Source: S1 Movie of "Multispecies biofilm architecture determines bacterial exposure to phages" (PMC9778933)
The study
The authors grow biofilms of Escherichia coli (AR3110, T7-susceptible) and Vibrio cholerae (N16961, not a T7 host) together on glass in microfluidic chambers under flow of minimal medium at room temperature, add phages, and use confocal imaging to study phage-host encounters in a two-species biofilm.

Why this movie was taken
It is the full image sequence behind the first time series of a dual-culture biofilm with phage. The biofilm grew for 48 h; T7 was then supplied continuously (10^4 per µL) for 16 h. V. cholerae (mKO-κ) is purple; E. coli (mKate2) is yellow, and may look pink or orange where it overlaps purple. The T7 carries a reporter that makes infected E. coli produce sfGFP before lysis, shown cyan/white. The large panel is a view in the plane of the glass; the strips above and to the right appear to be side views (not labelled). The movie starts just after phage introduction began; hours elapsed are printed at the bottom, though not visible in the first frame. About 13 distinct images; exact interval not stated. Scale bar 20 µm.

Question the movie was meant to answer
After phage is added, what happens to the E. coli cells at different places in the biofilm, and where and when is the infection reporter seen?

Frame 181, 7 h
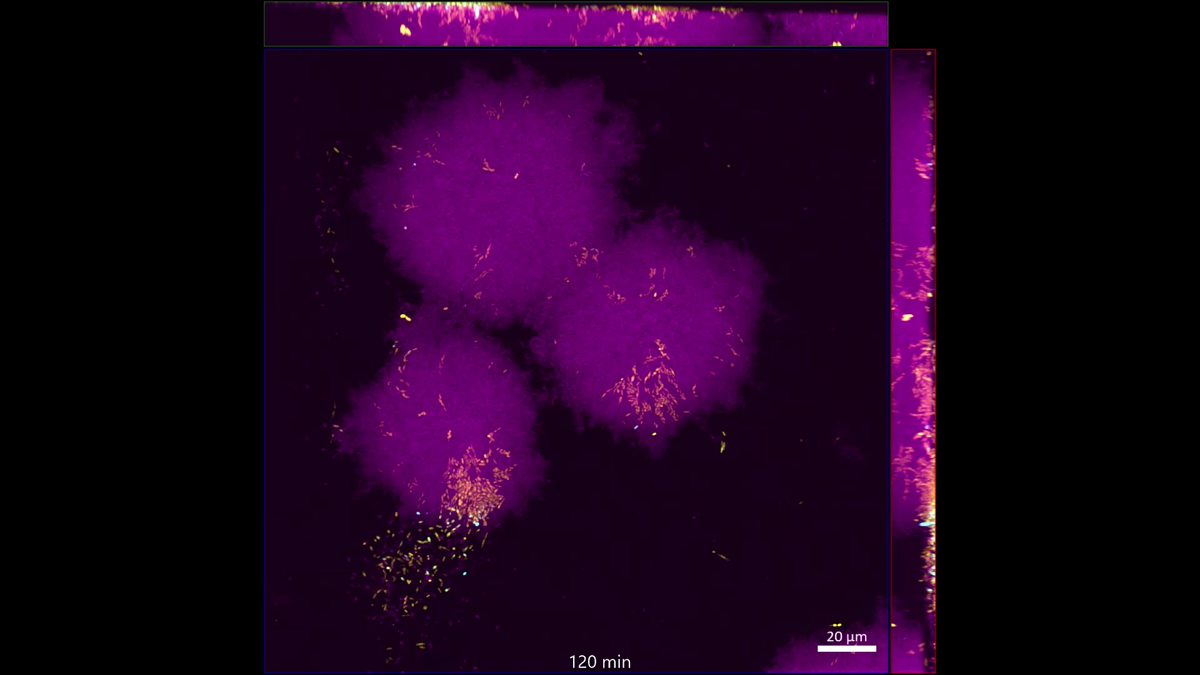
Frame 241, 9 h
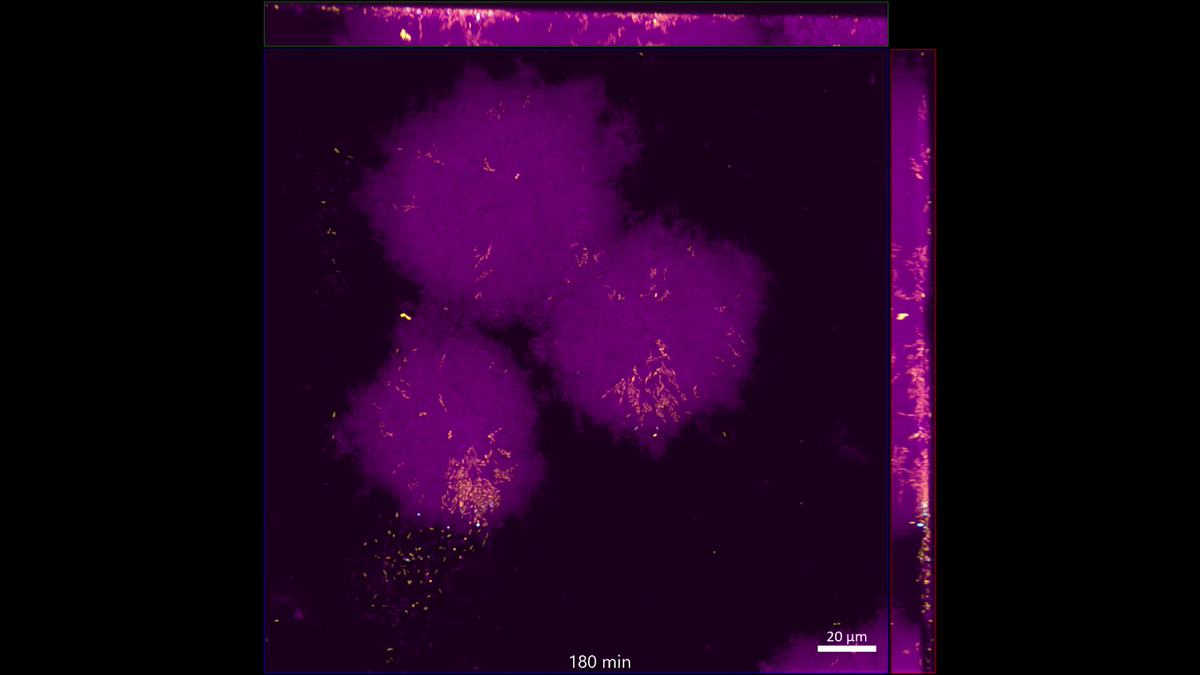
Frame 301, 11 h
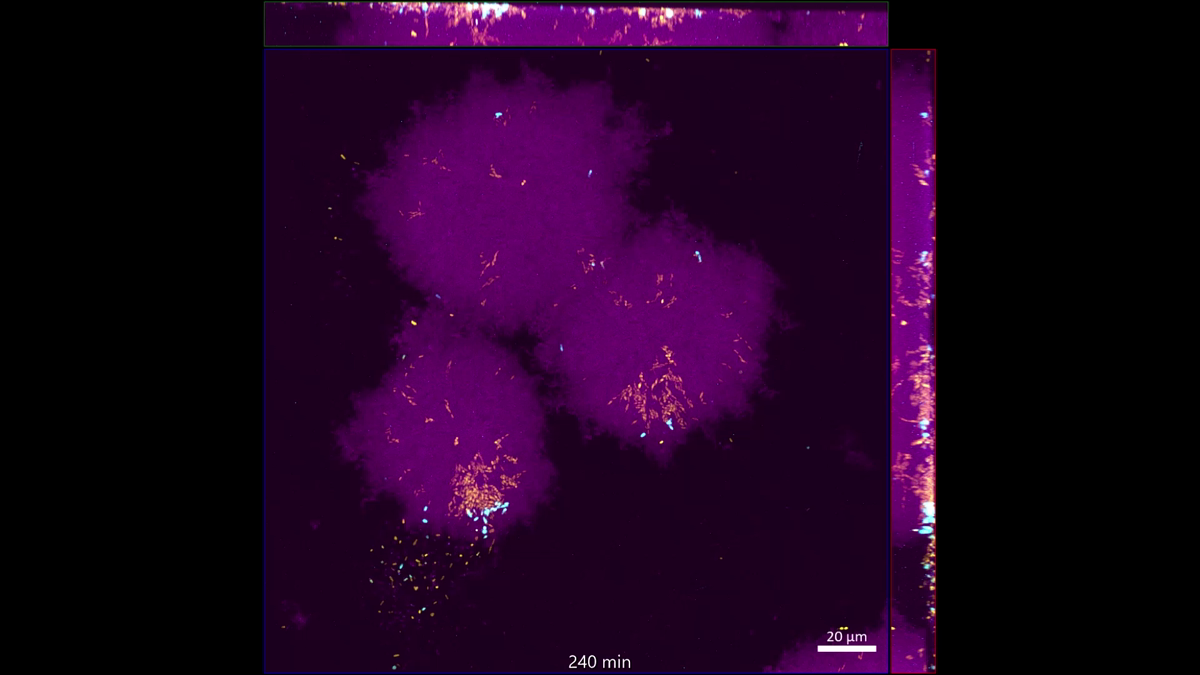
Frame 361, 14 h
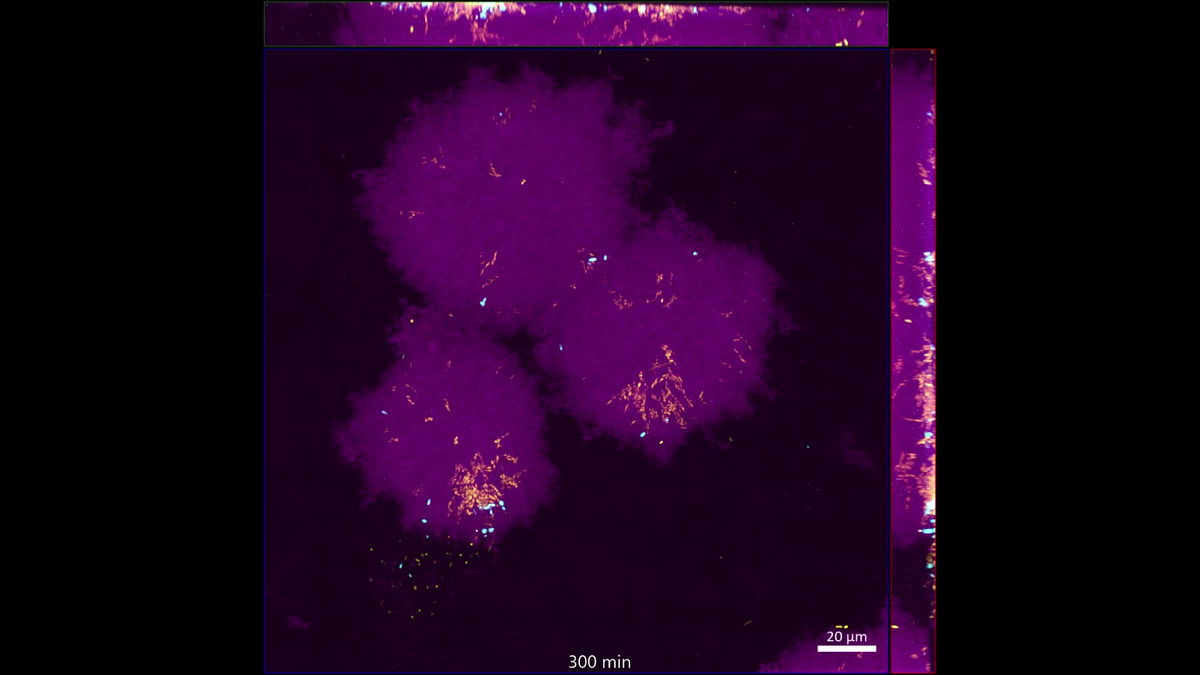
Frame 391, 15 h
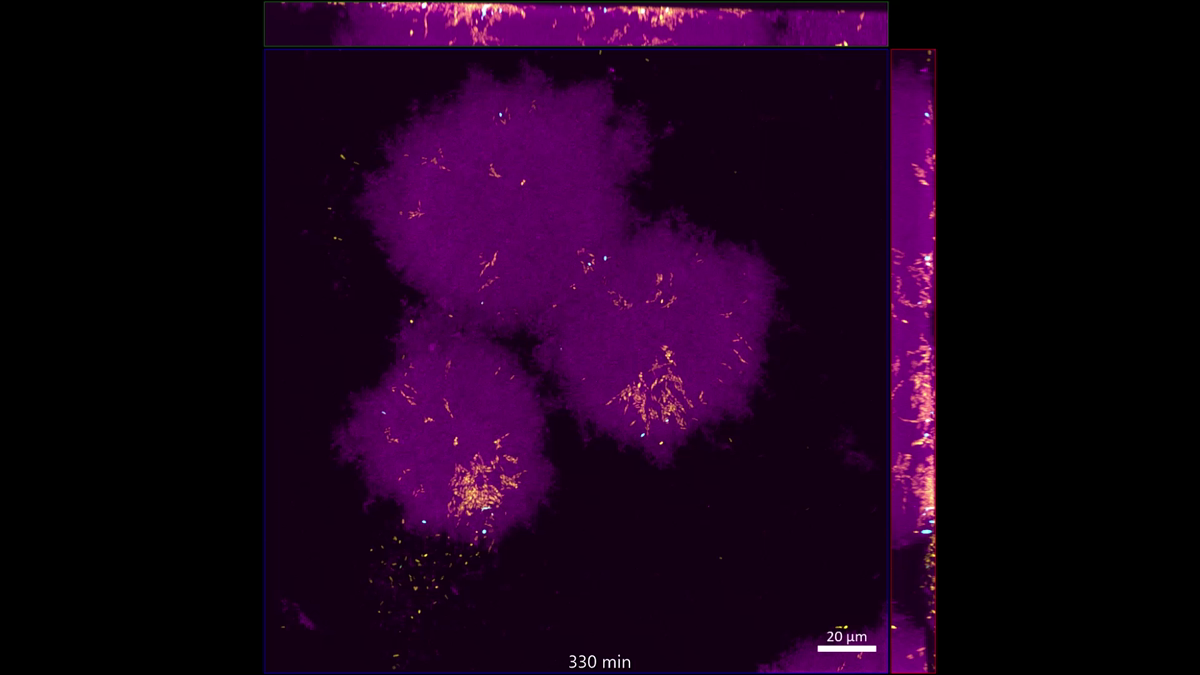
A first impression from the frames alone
Second infection wave starts at almost the same time in widely separated places. Seen: sfGFP is sparse at 180 min. By 210-240 min it appears in the sheltered lineage's outer band, in cells at a colony junction tens of µm away, in some patch stragglers, in a group at the fan's base and in isolated cells within other colonies. Many of their neighbours stay dark. Inference: a front fed only by local bursts should spread from one place, so near-simultaneous onset suggests a shared trigger or timer. Candidates are a similar delay for slow phage entry, slow infection in starved hosts, a change in phage or medium supply, or nutrients and oxygen freed when the exposed E. coli died, which could let silently infected cells express the reporter. The 180 min image is dimmer, which exaggerates the synchrony.

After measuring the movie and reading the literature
Late phage wave real; its synchrony is unresolved
Some sheltered E. coli light up with phage infection hours after the exposed cells have died, and many of these first appear in one image, but a dim image before it, a repeated image and two conflicting clocks mean the movie cannot show that they started together.

The decisive tests could not be run: raw intensities at fixed gain, finer sampling, true times, and phage washout. The cause of the late wave is therefore untested.

Most exposed E. coli light up and are largely gone within about 90 min of T7 arrival. Infection is then seen again at 210-240 min in the sheltered lineage's outer band, the patch, and separate places in other colonies. This return is partly real. Junction, top and right-edge cells go from background to bright and stay so.

Its sharpness is unreliable. "120" and "150 min" are one acquisition shown with two display settings, so a time point is missing. The 180 min image is displayed low: a persistent infected cell reads 163 at 90 min, 124 and 162 in the two copies, 69 at 180 and 170 at 210. The jump from 10 to 33 objects is thus exaggerated.

In the one band that could be followed, infection continued from the first wave. Of 12 listed sites, 7 were clearly positive before 210, and the infected zone moved about 9.3 µm inward between 60 and 270 min. This is the orderly front that the reader said would refute a common start, though it holds for this band only and nearly stops after 210.

Elsewhere the counts favour the reader. Eighteen of 44 bright sites at 210 were dark at 180, against six or fewer new sites in each later image. Outside band and patch, seven places lit at 210 and three at 240, against one each at 270 and 300; the seven were dark in the duplicate image too. My random-timing test found no clustering in ten events, but its grouping hid places lit again at 210, so I do not rely on it.

The clock is the remaining obstacle. The field shifts about 4 µm exactly between 180 and 210. Fig 1A's "4.5 h" panel shows the same cells as the movie's 210 min image, and its "9 h" panel matches "16 Hours". Tissue expansion across the jump is small, which argues against a long gap. Onset is bounded only between the duplicate and 210, at least 60 min by the printed labels.

A slow front plus separate arrivals, blurred by these faults, is most likely (about 60%). A real surge from a condition change remains open (about 20%), and stored infections have no direct evidence. The paper already shows this image and reports partial waves; the nearest other paper opened uses the same reporter without a second wave. Useful by-products are the duplicated image and the conflicting time labels.

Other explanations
1. Real surge from a change in supply, temperature or flow at an imaging restart, about 20%. For: field jump exactly there; seven separate places first bright at 210. Against: no restart is stated in the passages read; onsets also at 240, 270, 300; the band began earlier.

2. Common delay for phage entry or slow infection, about 8%. For: most late onsets fall at 210-240. Against: in-plane depth does not predict onset (Spearman 0.18, p = 0.63, n = 10, weak); some late sites are marginal, not deep.

3. Silent infections expressed after nutrients or oxygen were freed by dead E. coli, about 6%. For: most exposed E. coli were gone by 90 min, before the surge. Against: no measure of nutrients or growth state; medium flows continuously; band positive earlier. Untested.

4. Pure display artefact, about 4%. For: display changes are proven. Against: junction 33 to 153, top 13 to 160, right 39 to 168 and persistent; the authors' own figure shows the band infected.

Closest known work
PMC9778933 (source; opened): same image, and waves entering embedded groups partially. Left over: the clustering of onsets at the 210 min image in separate places, which the text read does not mention and which is not established here.
PMC8346279 (opened, passages): nearest separate paper. Same sfGFP reporter phage; phages trapped in curli matrix stay infectious and infect arriving cells. E. coli only, endpoint images, no second wave.
PMC11831127 (opened, passages): lambda infection confined to the periphery of E. coli groups by packing; temperate phage, over days.
PMC7035299 (abstract only): model of lysis delay and self-protection of colonies.
PMC13483400 (abstract only): starved hosts may give prolonged latent periods; model, no biofilm.

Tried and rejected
Random-timing test: ten interior events (60:2, 90:1, duplicate:0, 180:0, 210:2, 240:3, 270:1, 300:1, 330:0) clustered as strongly by chance in 33% of draws. I no longer rely on it. Its grouping merged spots within 9 px and kept the first date, which hid places lit again at 210 (234,210 and 281,285), required more than 3 µm depth, and counted two adjacent junction spots as two events. It was not rerun after this was noticed, and the site list of a check clusters more strongly at 210-240.
Object counts as a clock: rejected, since display changes.
Tissue expansion as a clock: gave evidence against a long gap.
Background green as a gain gauge: uninformative, clipped to zero.
Figure match by computation: file not in the sandbox; done by eye.
Depth versus onset: no relation, low power; in-plane depth overstates shelter where colonies merge.

